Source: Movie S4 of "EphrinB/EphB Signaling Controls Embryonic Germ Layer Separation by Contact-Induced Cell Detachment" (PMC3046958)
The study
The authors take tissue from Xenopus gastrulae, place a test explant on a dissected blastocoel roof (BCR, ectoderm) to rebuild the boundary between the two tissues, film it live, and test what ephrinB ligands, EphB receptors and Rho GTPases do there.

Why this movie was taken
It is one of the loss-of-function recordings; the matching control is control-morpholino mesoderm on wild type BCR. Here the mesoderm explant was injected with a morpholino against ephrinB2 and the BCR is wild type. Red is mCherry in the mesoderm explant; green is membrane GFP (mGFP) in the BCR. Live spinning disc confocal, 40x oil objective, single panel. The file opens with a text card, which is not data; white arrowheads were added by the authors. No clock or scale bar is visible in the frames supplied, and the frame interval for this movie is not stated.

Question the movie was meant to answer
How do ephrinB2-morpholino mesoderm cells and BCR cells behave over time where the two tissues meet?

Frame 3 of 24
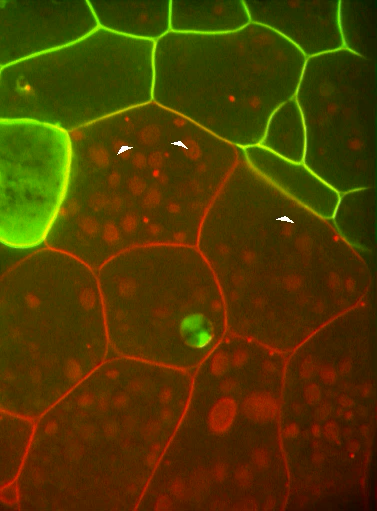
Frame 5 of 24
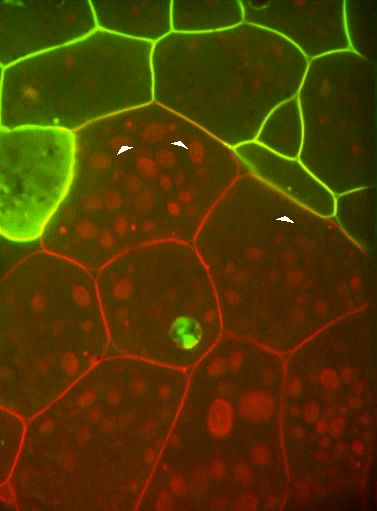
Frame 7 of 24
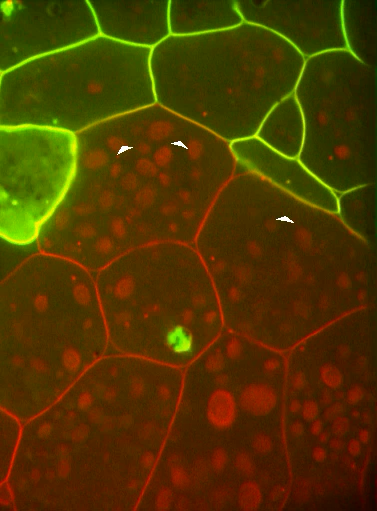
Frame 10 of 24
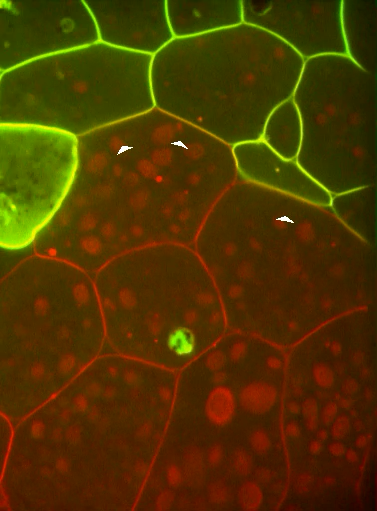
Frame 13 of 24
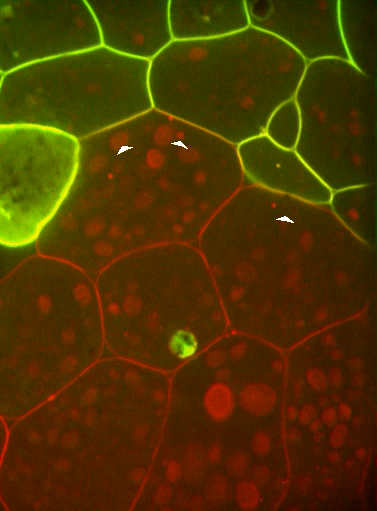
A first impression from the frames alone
A mesoderm cell with no visible BCR contact seems to hold BCR-derived material that is being processed. Seen: the body keeps its place in the cell near one corner. It starts as a round profile with bright and dark sectors (3-5), becomes a smaller irregular clump (6-12), looks rounder and hollower (13-17), and ends dim, speckled and mixed in channel (20-24). The sector pattern differs between neighbouring frames, as if a membrane clump moved within a vacuole. BCR membranes do not fade to the same degree. Established: lysosomal acid quenches GFP more than mCherry. Inference: BCR membrane or a cell fragment was taken up earlier, by trogocytosis, trans-endocytosis of Eph-ephrin complexes or debris clearance, and is now being compacted and acidified. Trans-endocytosis is one known way for Eph-ephrin contacts to end, so the cargo matters. The host cell does not touch the BCR in this plane, so it may have been at the border earlier or touch the BCR above or below. The apparent focal step at 16-17 explains part of the dimming.

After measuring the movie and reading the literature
One mesoderm cell may be digesting ectoderm debris
In one of about eight mesoderm cells in one recording, a round green body, probably swallowed ectoderm debris, shrinks and loses most of its green signal while keeping its red, but its uptake was not filmed and its digestion was not tested.

The claim kept is narrow: one green body, in one of about eight mesoderm cells in view, in one movie, shrinks and loses green. Tests that would show it is swallowed and digested (z-stack, filmed uptake, pH or lysosome marker, death marker, counts across conditions) cannot be run on these files. The one count possible went against a general claim: no persistent body in either of the two other testable movies, S3 and S6, with every frame run. Three others use a yellow explant and cannot test it.

What is seen. The body lies inside the same cell outline in 22 of 22 frames and is the only object the detector finds. It starts about 33 px wide, roughly a third of its host, with bright and dark sectors that rearrange. In frame 3 its interior red is below that of the host cytosol despite green bleed-through, so it displaces cytosol in the imaged plane. Area falls from 847 to 347 px. Integrated green goes from 72k up to 96k, then down to 13k. Ectoderm membranes lose only about 5%.

What speaks against a simple digestion story. Green rose before it fell. A focus step at frames 16-17 removes about 20k of the signal, although the body loses a further 56% afterwards, when ectoderm membranes are steady. Ectoderm structures that should carry no mCherry also redden, and the bright ectoderm cell gains about as much red as the body does. Late integrated red in the body is flat, so red is retained and concentrated rather than shown to be added. The red rim in frames 3-5 disappears after crosstalk correction.

Best reading, inferred at about 60%: debris from a damaged ectoderm cell, perhaps from dissection, compacting in a phagosome-like vacuole. Debris in a pocket between cells is the main rival. Of the first reader's terms, 'compacted' is supported, 'acidified' is untested, and Eph-ephrin trans-endocytosis is poorly supported: published Xenopus endoderm vesicles are 0.05-3 um, this body is large relative to its cell, and the host is depleted of ephrinB2. No link to the morpholino can be made.

The source paper does not report it in the text, legends or the figures opened (1, 4, 6, S3, S7); Fig 4B, the matching panel, shows no such body. The nearest opened paper in kind reports clearance of dying cells by neighbours in mouse blastocysts. What remains new is a single frog example across a tissue boundary, of modest interest.

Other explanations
1. Debris in a pocket or gap between mesoderm cells, cut in section inside the outline, degrading outside the cell: about 17%. For: no z-stack; the body ends against the lower wall; no early rim after correction. Against: cytosol surrounds it in frames 3-6.
2. Out-of-plane body with focus drift and unequal bleaching: about 10%. For: step at 16-17; green rise then fall could be movement through focus; host cytosol green fell about 24%. Against: it displaces host cytosol in the early frames; BCR membranes lost only about 5%.
3. Eph-ephrin trans-endocytosis or trogocytosis: about 7%. For: known in Xenopus endoderm. Against: body about 30% of host-cell diameter against 0.05-3 um vesicles (no scale bar here, so size is relative); ephrinB2 depleted; no visible BCR contact; cargo unknown.
4. Autofluorescent or host-made body: about 6%. For: nothing positive, not excluded. Against: as bright in green as BCR membrane, and no similar green granule in the other cells in view.
For the COLOUR shift alone, GFP redding or growing crosstalk is at least as good as acid quenching; it does not explain shrinkage or selective green loss.

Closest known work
Nearest in kind, opened: PMC8085119, mouse blastocysts, where more than 20% of apoptotic cells are engulfed by neighbouring blastomeres. Same: embryonic cells clear dead neighbours. Differs: mouse, fixed samples, no germ-layer boundary.
Nearest in tissue, opened (passages): PMC5589415, Xenopus gastrula endoderm, ephrinB1-dependent macropinocytosis and trans-endocytosis, vesicles 0.05-3 um. PMC6781437, Gulp1-dependent EphB/ephrinB trogocytosis and membrane uptake in Xenopus endoderm. Both differ in tissue, size and cargo.
Search abstracts only: PMC5836524, PMC13522565, PMC4172438, PMC7405548 and PMC4575167 (GFP/GCaMP green-to-red conversion).
What is left as new: one example of probable ectoderm debris inside a Xenopus mesoderm cell, followed while it shrinks. I found no printed example of this, but the search covers openly licensed titles and abstracts only.

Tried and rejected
Colour shift as evidence of acid: not usable, because BCR structures redden too. Late red as new host label: not shown, integrated red flat in 17-24. Host membrane rim from frame 3: not supported after correction. Focus or general bleaching as the whole cause: unlikely, given the BCR comparators, but local effects remain possible. A morpholino effect: cannot be tested with one body. Repeats in all frames of S3 and S6: none persistent. Clues in Figs 4B, S3, S7: none.

